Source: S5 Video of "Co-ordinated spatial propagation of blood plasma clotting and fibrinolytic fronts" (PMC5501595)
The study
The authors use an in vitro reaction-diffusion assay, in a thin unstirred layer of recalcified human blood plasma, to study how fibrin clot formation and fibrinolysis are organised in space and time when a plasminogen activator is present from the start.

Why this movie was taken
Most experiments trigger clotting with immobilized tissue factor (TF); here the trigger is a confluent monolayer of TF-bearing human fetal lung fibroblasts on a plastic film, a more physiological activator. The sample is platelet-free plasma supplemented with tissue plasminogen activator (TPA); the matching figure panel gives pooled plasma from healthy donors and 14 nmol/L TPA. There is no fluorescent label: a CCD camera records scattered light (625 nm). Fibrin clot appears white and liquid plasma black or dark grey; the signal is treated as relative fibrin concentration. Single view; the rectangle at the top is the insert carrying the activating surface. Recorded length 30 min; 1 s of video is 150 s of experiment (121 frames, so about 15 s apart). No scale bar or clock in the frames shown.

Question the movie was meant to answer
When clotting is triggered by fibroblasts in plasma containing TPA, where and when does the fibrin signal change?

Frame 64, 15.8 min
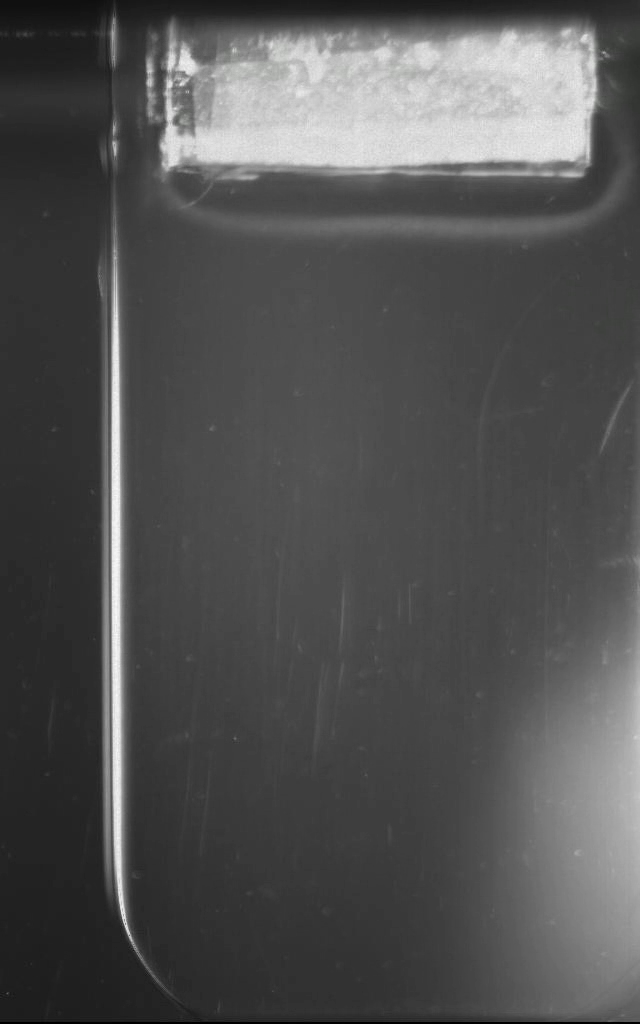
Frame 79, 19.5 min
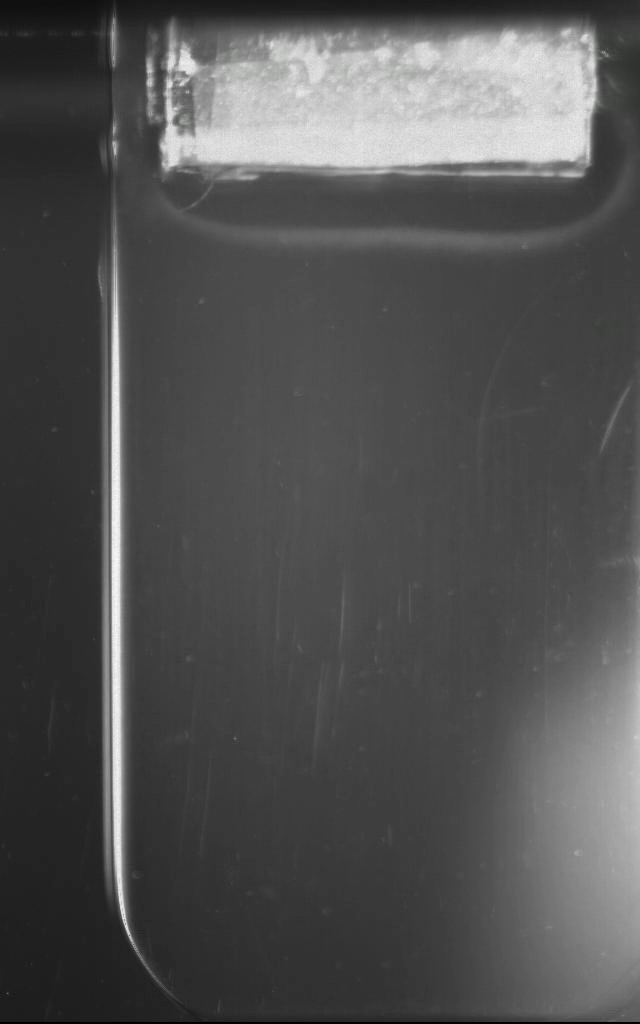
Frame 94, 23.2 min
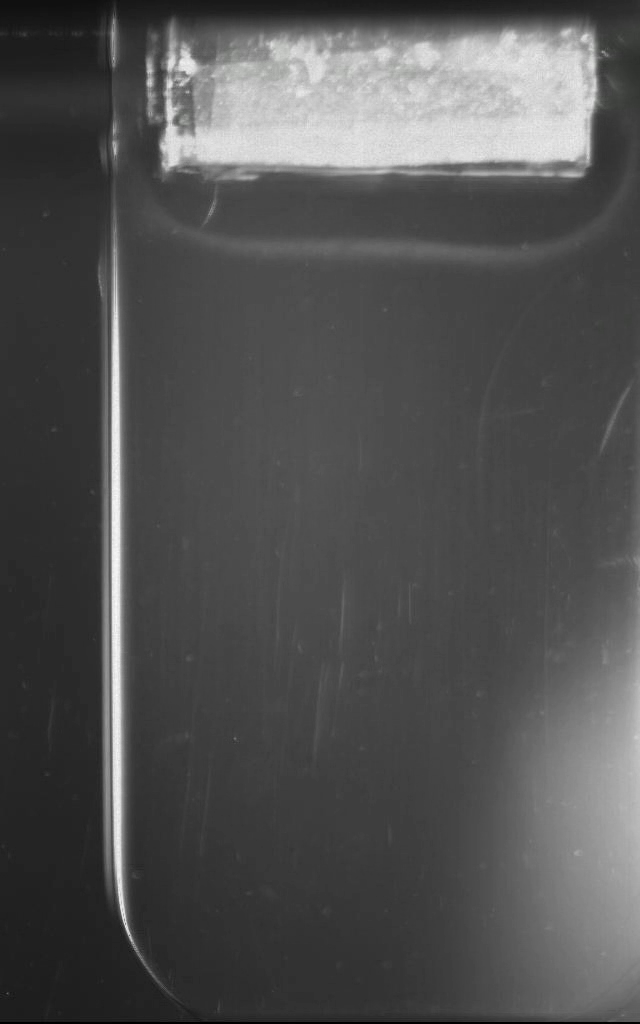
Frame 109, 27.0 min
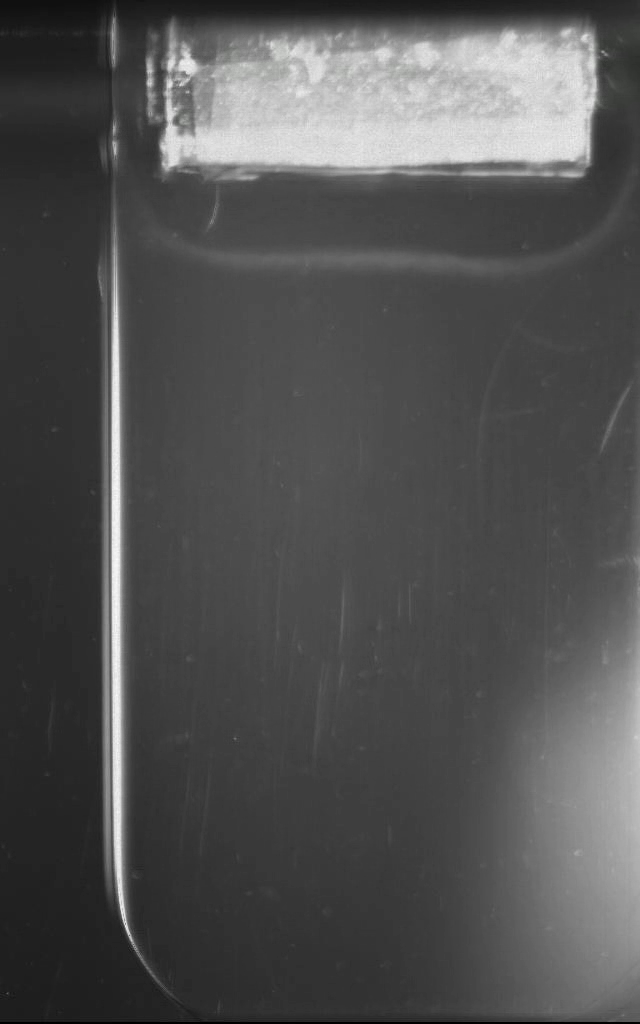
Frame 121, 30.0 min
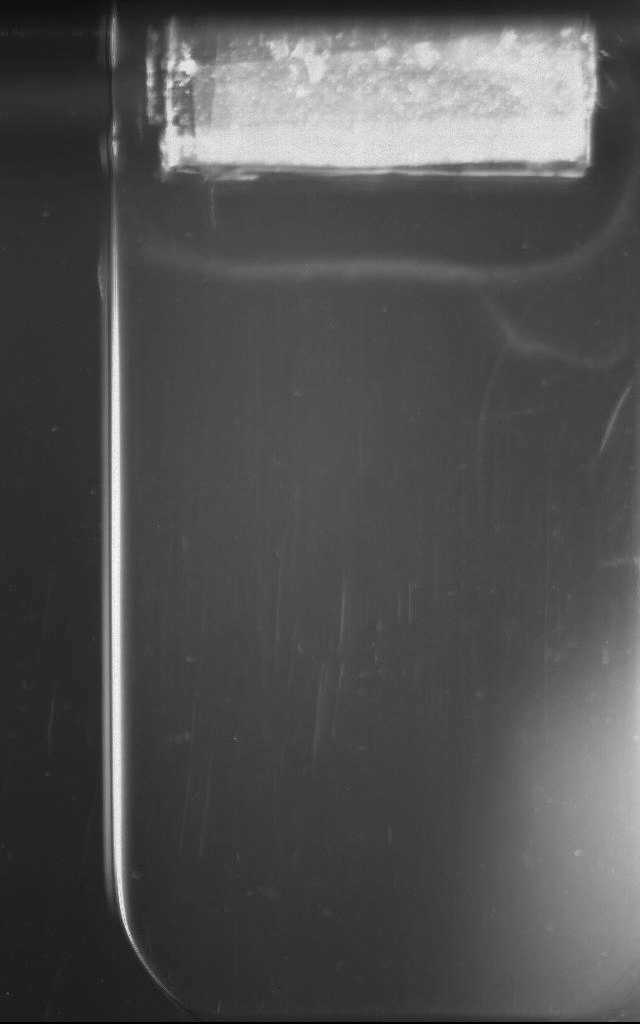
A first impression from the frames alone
The late arc lies about as far from the early patch as the main band lies from the fibroblasts, as if a clotting wave had run unseen for about 12 min. By eye on the close-ups, the arc at 30 min curves round the early patch site. Its distance from the patch centre is similar to, or slightly less than, the band's distance from the cell edge. The patch and the fibroblast rim began scattering within about a minute of each other. Equal travel over equal time is what two copies of one wave would show. No ring is visible between about 14 and 26 min, so an activation front (thrombin, IXa or XIa) may have advanced while standing fibrin stayed below the scattering threshold, because lysis matched polymerisation or the ring was too thin. If so, the visible fibrin band would be only the supra-threshold part of a more robust hidden clotting wave, and a clot that looks fully lysed could still be spreading. The invisible phase is inferred.

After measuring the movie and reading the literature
Stray clot dissolves, then its site clots again
In one experiment a faint stray clot beside the cells dissolved and its site clotted again roughly ten minutes later, but its edge had barely moved meanwhile, so it was not a hidden twin of the main clotting wave.

In plasma containing a clot-dissolving drug, a fibrin band formed on fibroblasts and moved away while dissolving behind. A faint separate patch appeared nearby at 1.75 min and was nearly gone by 12-14 min. At 26-27 min an arc lit up at the same place. The first reader proposed two copies of one wave, the patch's copy travelling unseen for about 12 min. No thrombin or fibrinogen signal was recorded, so unseen activity itself cannot be tested; only its fibrin can.

Patch and arc are real: the camera did not drift and Fig 3D shows both. An arc circle at 27.25 min is centred on the patch, though fits at other times wander.

The equal-travel claim fails in this one event. The patch edge reached y=340 by 7 min and stood still to 12 min while fading. On relighting at 26 min it had gained 9 px, the main band 53 px; at four thresholds the gains are 6-9 against 53-55 px. The arc-to-band distance ratio is 0.61 at 26 min and 0.79 at 30 min. No moving ring above about 0.3 grey levels appears in 14-22 min, although planted rings and the later arc are recovered; compression could hide fainter ones.

One result partly favours the first reader: a faint outward signal does precede the arc. But it begins late, at the patch centre at 21-23 min, reaching the middle at 24.25, the lower part at 25.25 and the old border at 25.75 min. It is only about 1 grey level, just above the null range, and is not glow from the band. Its pace, about 20 px/min, is far above the band's 2.9, so it may be uneven brightening rather than a front.

The simplest reading is fresh clotting of the old site, with the bright arc forming at the former border and then moving at about the band's speed. What relit it is untested: a lasting particle or cell, or debris that fell through the site at 20-24 min, would both fit. Spent fibrinogen inside the border is also untested, and the arc's one-sidedness speaks against a simple version. A particle stopped at the future arc 2-3 min early, but it had crossed the visible band unhindered, so I do not rely on it.

None of five other movies repeats it. The paper prints the event and, where read, does not discuss it. Stray clots are known in this assay; what is left as new is one unreplicated lysis-then-return.

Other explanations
1. Hidden full-speed twin wave from about 2 min, as proposed (about 5%). For: the 27.25 min arc fit lies on the patch, onsets within a minute, similar speed once visible, and a faint outward signal does precede the arc. Against: that signal starts at 21-23 min, not 14; gain of 6-9 px v 53-55 px at four thresholds; no moving ring in 14-22 min.
2. Slow or stalled sub-visible front at the old border (about 15%). For: same border; a drifting particle stopped at y=347-349 at 24.25 min, where local signal was 0.07, then moved outward with the arc from about 27.5 min. Against: refill starts at the centre, not the border; the same particle crossed the visible band (signal 30) unhindered, so it is a poor gel probe. At best it shows 2-3 min of unseen gel.
3. Unrelated second trigger, such as the curved scratch or debris falling from the insert (about 16%). For: a scratch ends near the patch; particles fell through the site at 20-24 min, just when the refill began. Against: the refill matches the old footprint.
4. Optical or codec artefact (about 4%). Against: no drift, coherent arc, published in Fig 3D. For, in the faint phase only: 60-85% of pixels are unchanged between frames.

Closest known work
Nearest: PMC3909194 (opened by passages): isolated spontaneous clots away from the activator in the same assay, 1 of 35 healthy donors and more in patients, attributed to particles with IXa/XIa. Same: stray clot. Differs: the passages read describe no added plasminogen activator and no lysis and return. PMC5501595 (source, opened): same movie, event printed in Fig 3D and not discussed where read. PMC12283144 (opened by passages): lysis from dense fibrin outward; no return in those passages. PMC7259734 (abstract opening only): microparticles and clotting centres. Seven searches showed no stray clot lysing and re-forming. Left as new: the lysis-then-return sequence at one site, once.

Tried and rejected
Hidden moving ring, 14-22 min: not found above about 0.3 grey, with planted and real positive controls. Particle arrest as proof of gel: dropped, since the particle crossed the visible band. Band glow as cause of the refill: rejected with distance-matched controls. Early centre onset at 21 min: not relied on, since at 21.5-23.25 min a shifted box is +0.38, inside the null. S4 spot as a repeat: drifting particle, then new clot. Fibrinogen depletion: untested.

